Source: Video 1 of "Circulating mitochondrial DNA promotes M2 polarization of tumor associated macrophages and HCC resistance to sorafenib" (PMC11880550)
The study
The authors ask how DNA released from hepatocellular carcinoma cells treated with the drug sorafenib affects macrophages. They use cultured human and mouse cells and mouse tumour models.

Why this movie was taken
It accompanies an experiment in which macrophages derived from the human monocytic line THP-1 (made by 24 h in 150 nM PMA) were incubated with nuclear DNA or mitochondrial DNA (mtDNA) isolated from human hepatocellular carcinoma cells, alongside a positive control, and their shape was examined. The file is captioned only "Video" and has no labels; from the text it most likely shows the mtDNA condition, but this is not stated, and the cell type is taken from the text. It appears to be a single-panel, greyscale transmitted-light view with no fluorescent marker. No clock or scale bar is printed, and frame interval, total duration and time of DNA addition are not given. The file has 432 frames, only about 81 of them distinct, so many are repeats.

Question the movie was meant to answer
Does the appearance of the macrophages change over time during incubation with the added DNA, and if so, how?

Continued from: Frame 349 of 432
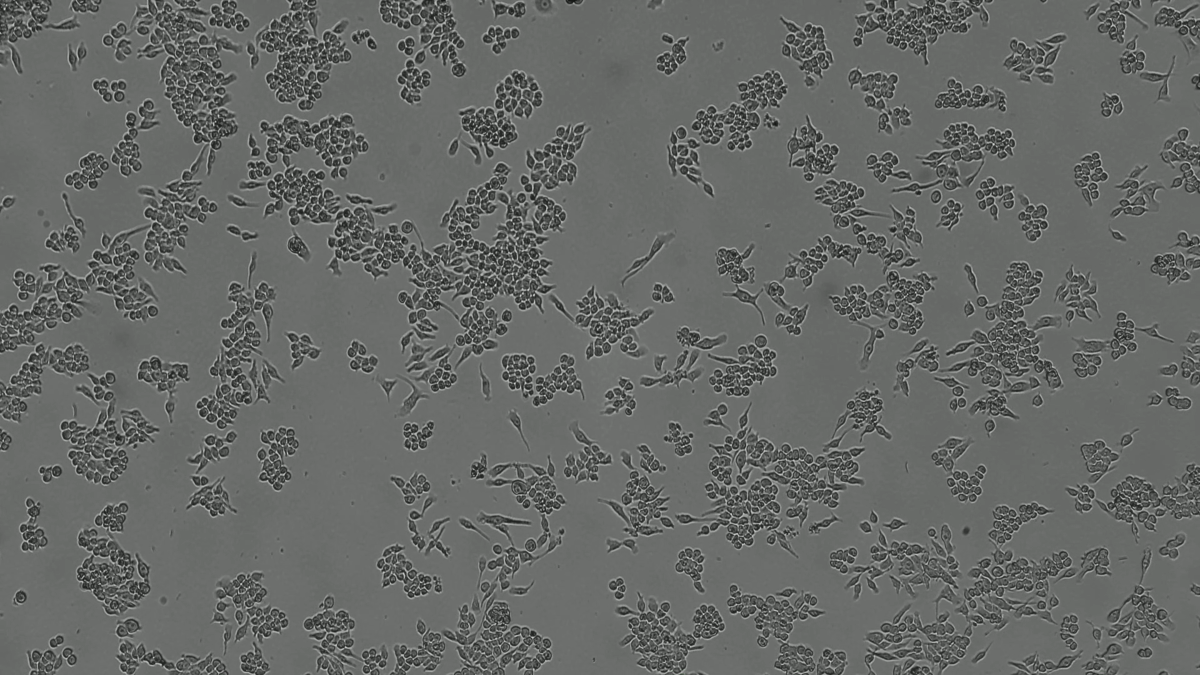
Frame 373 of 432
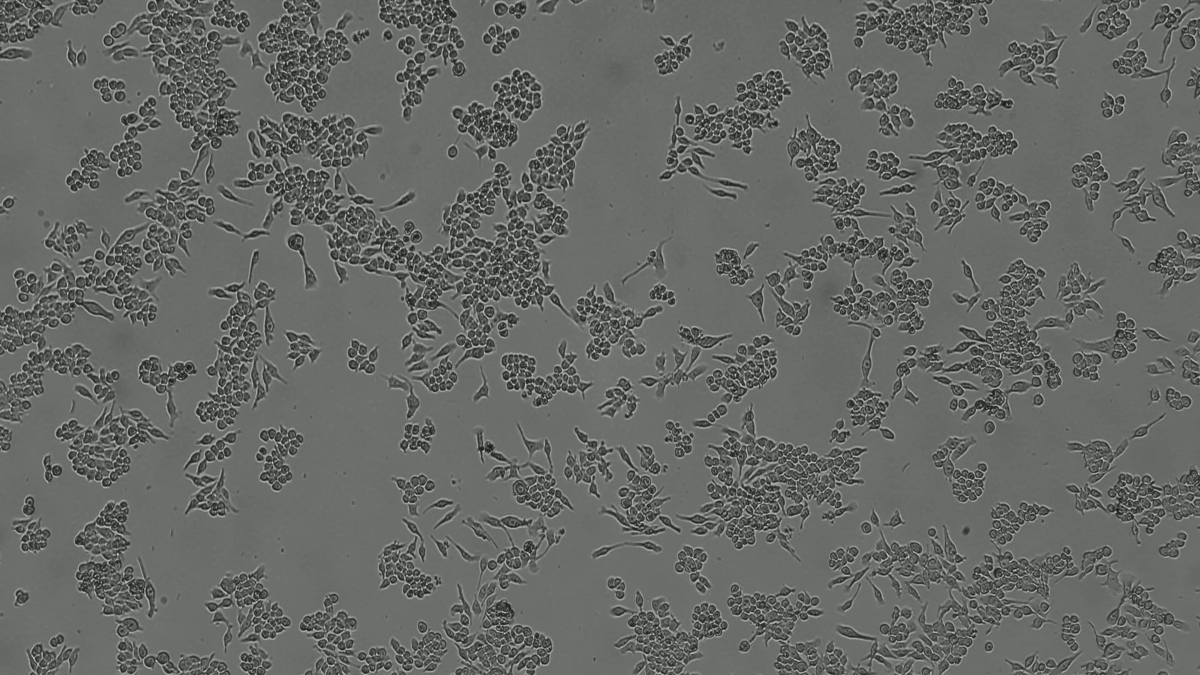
Polarised cells now dismantle parts of their groups, suggesting that in these cells substrate traction outcompetes cell–cell adhesion. Right of centre near the top, the lower end of a curved group loosens and sends spindles onto open substrate. The chain of cells left of the lower-central cluster also disperses into separate spindles. Elsewhere a cell below the right-central group stretches to reach the next group, so crawling rebuilds contacts as well as breaking them. The two flattened, multi-pointed cells below the central cluster stay spread while changing shape and drawing together, supporting firmer integrin anchorage.

Left of centre, the partner of the granular sphere crawls out from its side with a broad leading foot, until only a thin neck joins them. The sphere stays round, so these are two cells adhering while one pulls.

Between the central and right-hand groups, a small tapered cell lying along a long, spread cell condenses into dark beads that remain on the larger cell. This is probably death of the small cell; clearance by its neighbour is possible, but uptake is not visible. A tapered cell beside the upper rosette rounds up, which could be de-adhesion or preparation for division. Many cells remain round, and DNA and PMA effects remain inseparable.

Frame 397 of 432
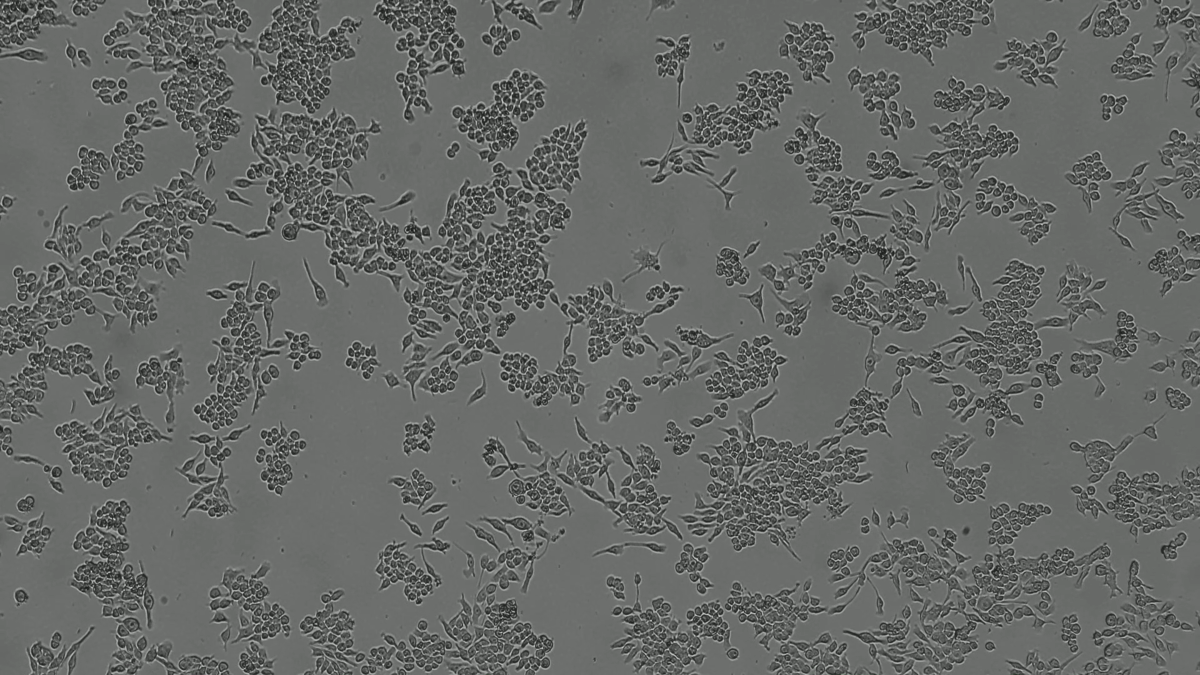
Cells are still dividing while others polarise and crawl. Below the upper rosette, an isolated cell loses the last of its tail, becomes smoothly round and then cleaves into two smaller, touching cells that stay together. With no neighbour arriving, this is division. It is one visible case within steady growth, as cell number rises by several per cent over the interval; many cells therefore still cycle, consistent with incomplete PMA differentiation.

Left of centre, the neck between the granular sphere and the crawling foot stretches, thins and breaks. The foot remains a complete-looking spindle with a tail toward its former partner, while the sphere stays round and rejoins nearby cells. Traction has evidently overcome the adhesion between two cells.

Near the top, a spindle crosses from the curved group to the small group above, its tail trailing behind. The long cell between the central and right-hand groups broadens and grows many points, throwing a thin fan in one direction and then another, probably through several competing actin fronts, while a dark bead stays attached to it. Most cells remain round, and neither division nor movement identifies DNA as the cause.

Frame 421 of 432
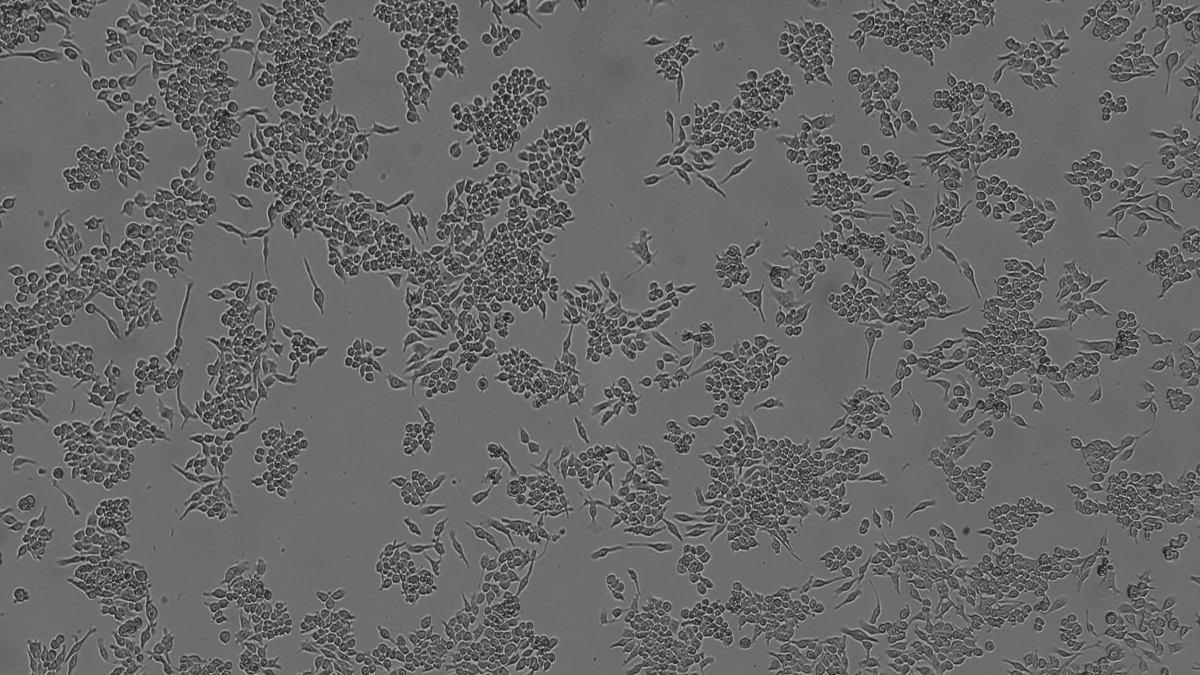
Polarised cells now extend across several cell diameters, and some of these extensions bridge groups. Beside the left-centre column, a faint, flattened cell gives rise to a narrow process tipped by a small fan, which lengthens at each step to about five cell diameters. Such length implies firm adhesion at the advancing tip, with microtubules probably supporting actin-driven protrusion. From the column's top, another cell tapers upward late in the interval and meets the chain below the large cluster. Near the central cluster, a free spindle joins an arm extending from it, so crawling again rebuilds contacts.

Rounding has more than one outcome. A tapered cell below the central cluster rounds up and stays round, but a spindle farther below rounds and is then replaced by two small, angular, joined cells, which fits division with quick respreading. The daughters below the upper rosette, one of which briefly tapered, press together into what looks like one body, but a pale line still separates them.

The multi-pointed cell between the central and right-hand groups keeps throwing thin fans in changing directions, so it is still active. Most groups still contain many round cells, and DNA and PMA effects remain inseparable.

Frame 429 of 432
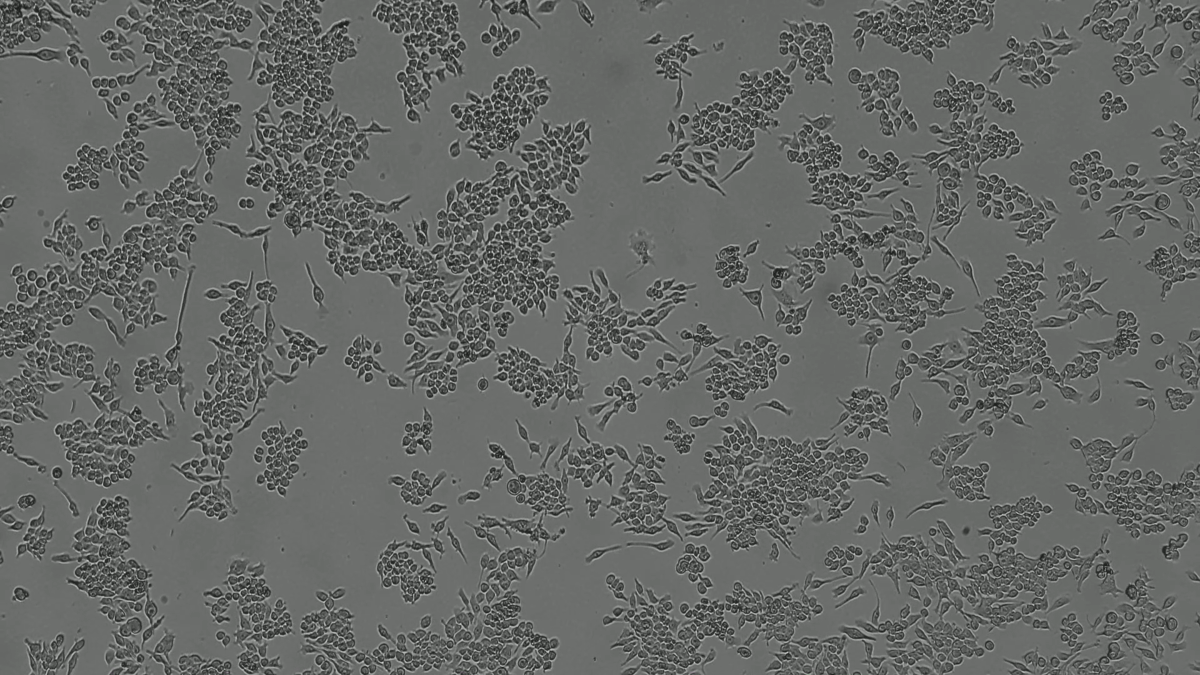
Polarisation and group loosening continue over this short last stretch, and another cell divides. Below the large upper-left cluster, a single tapered cell is replaced by two small, round, touching cells with no neighbour near enough to have arrived. Rounding and cleavage fell between images, but the result is the same as in the divisions seen earlier, so some polarised cells still cycle despite PMA.

Around the central rosette, spindles fan outward and its right-hand arm separates into tapered cells, fitting substrate traction overcoming cell–cell adhesion. The very long process beside the left-centre column persists, supporting firm anchorage.

The lone multi-pointed cell between the central and right-hand groups now shows a granular body with a broad, faint, ragged fringe on the side where it has already thrown similar fans. A ruffling, very thin lamella is the better reading; loss of integrity cannot be excluded from one image.

Many cells remain round, so the response is still mixed, and neither motility nor division separates DNA from PMA effects.

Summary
The cells, probably THP-1 macrophages, balance cell–cell adhesion and contractility against substrate adhesion and actin-driven protrusion, and they divide throughout. At frame 1 nearly all are round, in small separate groups. By frame 163 groups have enlarged in place and a few cells protrude, usually reversibly. By frame 217 a sizeable minority are tapered, mainly at group margins, and by frame 301 spindles and multi-pointed cells occur across the field, after a gradual rise. By frame 373 some cells have left their groups and crawl, flatten or bridge neighbours, and frame 429 keeps this mix of spindles and round cells.

Growth is as prominent as polarisation. Cell number rises steadily from roughly 1,000 to about 2,500 (approximate, because crowded cells are hard to count), and small groups become large, merging colonies. Divisions are seen directly: four cells become about nine smaller ones (frames 61–85), and later spindles round up, cleave and respread (frames 271–289, 307–331, 379–397). Some rounding that looks like failed adhesion is therefore mitosis. A few cells die, such as the lone cell below centre that shrinks to a remnant (frames 115–163). Real durations are unknown.

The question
Yes, the cells change: from almost uniformly round to a mixed population of round, spindle-shaped, multi-pointed and some flattened cells. Frames 1, 163, 301 and 373 show the progression, and frame 429 shows that it persists without becoming universal. Individual cells often round up again, in some cases to divide, so the trend is a population shift rather than a fixed switch.

The movie answers the question partly. The shape change is clear, but its cause is not: there is no untreated comparison, the condition is unlabelled, and PMA maturation or crowding could contribute. Elongation alone identifies neither DNA sensing nor a polarisation state such as M1 or M2.

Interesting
1. The colonies grow about two and a half-fold, although in other work 24 h of PMA left fewer than 10% of THP-1 cells in S phase (PMC7347797). Differentiation may be incomplete or reversing, or the cells may be another line, such as a mouse macrophage line. DNA could even promote growth: CpG-B oligonucleotides increase proliferation and migration of mouse macrophages (PMC4456401), though mtDNA may not act the same way. I am confident of the growth, not of its cause. EdU labelling, CD11b staining, line authentication and an untreated control would test this.

2. Spindles arise mostly at group margins while interior cells stay round (frames 301–429). Free substrate may permit polarisation, or crowding may suppress it. The pattern is fairly clear, but the mechanism is a guess. Seeding at different densities, with and without DNA, or blocking LFA-1 or β1 integrin would separate these.

3. Some cells may already act as phagocytes. A filament that lies still until frame 319 is contacted by a cell at 325, shortens, and is gone by 343; between the central and right-hand groups, a small cell condenses into dark beads that stay on its larger, actively ruffling neighbour (frames 361–429). Confidence is moderate for the filament and low for the beads, with one case of each. Labelled debris with a pH-sensitive dye, with and without cytochalasin D, would show whether material is taken up.

